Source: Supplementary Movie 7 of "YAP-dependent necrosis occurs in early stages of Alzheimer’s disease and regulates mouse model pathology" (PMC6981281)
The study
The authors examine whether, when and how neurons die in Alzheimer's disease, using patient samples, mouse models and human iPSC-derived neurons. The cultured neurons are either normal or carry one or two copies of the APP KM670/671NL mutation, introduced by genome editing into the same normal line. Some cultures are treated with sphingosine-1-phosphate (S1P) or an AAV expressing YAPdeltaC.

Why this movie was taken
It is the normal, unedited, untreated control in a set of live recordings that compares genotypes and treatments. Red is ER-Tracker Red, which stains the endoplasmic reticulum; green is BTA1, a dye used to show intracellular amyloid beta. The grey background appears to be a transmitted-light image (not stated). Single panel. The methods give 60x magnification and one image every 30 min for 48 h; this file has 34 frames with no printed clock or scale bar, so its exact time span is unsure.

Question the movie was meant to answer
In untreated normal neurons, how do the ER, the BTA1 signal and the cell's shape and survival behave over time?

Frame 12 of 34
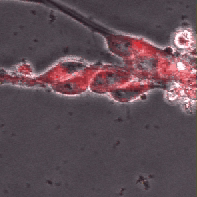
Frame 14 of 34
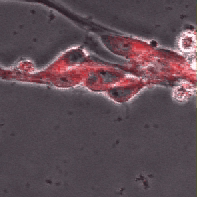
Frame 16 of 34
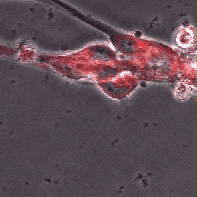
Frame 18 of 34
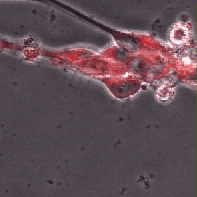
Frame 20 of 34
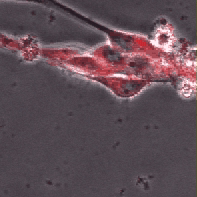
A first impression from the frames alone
The neurite bows when the soma is farthest out, so neurite tension may not be pulling the soma outward. Seen: when the upper soma is displaced outward, the neurite looks curved or splayed (13-14 and 22-23). When the soma is drawn inward, the neurite is one straight line (16-20) and stays largely straight in the final withdrawal. Inference: a neurite that pulled the soma out should be taut during outward movement. Bowing suggests that the soma is pushed out as the cluster relaxes, or crawls along its own neurite and leaves it slack. This weakens the explanation in my earlier notes that neurite pull outweighs cluster tension. The neurite would then act as a passive tether, with contractility in the cluster or soma setting the position.

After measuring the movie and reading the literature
Bowed neurite is a bundle splitting apart
The nerve fibre that seems to go slack is a bundle whose strands separate twice, each time near the end of an outward move of the cell body; it is mostly straight during outward movement, so its shape does not show whether it pulls on the cell.

What cannot be tested comes first: no force was measured and the far end of the neurite is off-frame, so this movie cannot show slack, pull or which cell owns which strand.

A soma at the edge of a cluster of normal iPSC-derived neurons slides out along a dark neurite and later withdraws. The first reader saw the neurite bow when the soma was farthest out and inferred slack.

The bow exists. The main dark line sags 2.6 px in frame 13 and 2.4 px in frame 22, and at most 1.0 px in the other 32 of 34 frames. Both onsets, 2 of 2, fall at or next to an outward extreme. That part of the observation stands and is what slack would predict.

But the shaft is a bundle. Two strands are resolved in 10 of 34 frames. In all six frames 24-29 the main strand to the soma is as straight as in unsplit frames, while a thin strand arcs up to about 13 px away; the shaft is single again by frame 30. In frames 13-14 a grey process runs from the split past the soma into the cluster. The reader's refuting condition, a curve from a separate strand, is met for 24-29 and only probable for 13-15 and 22-23, where the main line also curves.

Position does not set the shape. Frame 21 is straight and frame 22 bowed at the same soma position, by a second measure made from the soma's ER patch. Five of the ten farthest-out frames are split. In frames 12-34 sag follows neither measure of position (rho 0.05 and -0.25). Seven of nine outward steps have a straight, unsplit shaft, against the claim that it bows during outward movement; but withdrawal frames 30-32 are straight too, so shape cannot say who pulls whom (inference).

The best account is strands unzipping and rejoining; sliding neighbours as the cause is inferred. In olfactory explants this is established as a balance of adhesion and tension, and explant pull itself splits bundles (PMC5478281). A split is thus not a sign of slack. What is left as new is only the cell type and the timing of two onsets.

None of five other movies shows bowing tied to soma position, by eye. The source paper's live-imaging Methods count cell death only, Fig. 10b crops away from this neurite, and Fig. 6 and the supplements searched do not treat neurite mechanics.

Counts are two episodes in one bundle, in serially dependent frames. Over the whole movie split frames are farther out (p 0.007), though confounded with time.

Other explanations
Slack passive tether, soma pushed or crawling out: about 16%. For: 2 of 2 onsets at or next to an outward extreme. Against: 7 of 9 outward steps have a straight unsplit shaft; frame 21 is straight at the outermost position; the main strand is straight in 24-29. Untested by force.
Soma drawn out by a taut neurite, bow as a turnaround effect: about 9%. For: straight in 7 of 9 outward steps. Against: equally straight in withdrawal frames 30-32, so straightness does not discriminate; no force data.
Drift, focus or display artefact: about 3%. Jitter was removed and debris is sharp and stable; two strands are visible by eye. Halo can blur strand identity.

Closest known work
Nearest: PMC5478281 (opened by passages). Olfactory axons in culture zipper and unzipper through their shafts; adhesion competes with tension; pulling by the explant causes defasciculation and loops. Same: strands separate and rejoin beside a moving cell mass. Differs: mouse olfactory explants with manipulation; here one bundle of human iPSC neurons without any. Left as new: only the cell type and that the 2 onsets fall near outward extremes of a soma. Since pulling can cause splitting there, a split is not proof of slack.
PMC4699001 (abstract only): axon zippering and a model.
PMC5561127 (opened by passages): zebrafish placode somata displaced passively by neighbours, axon ablation does not stop them; like the reader's mechanism, but tested in vivo with somata moving away from anchored tips.
PMC11790904 (opened by passages): leading-process extension raises membrane tension and triggers actomyosin contraction that moves the soma.
PMC7490296 (abstract only): review of forces in neuronal migration.

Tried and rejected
Upper-boundary tracing was unreliable (3.0 px sag in plainly straight frame 9) and not used; its all-frame rho with edge was 0.39, p 0.02. Dark width v edge (rho 0.52, p 0.01) is opposite in sign to the claim but affected by a broad shadow in frames 31-34; not used. The upper-strand fit jumps between strands in 13-15 and 22-23 (rms 0.9-2.4 px). Loose two-strand settings pick up halo edges. A bump that stays in place on the shaft might show that the shaft does not slide, but may be debris. My first draft said that frame 22 was already on the return; the second position measure did not confirm this and it is withdrawn.

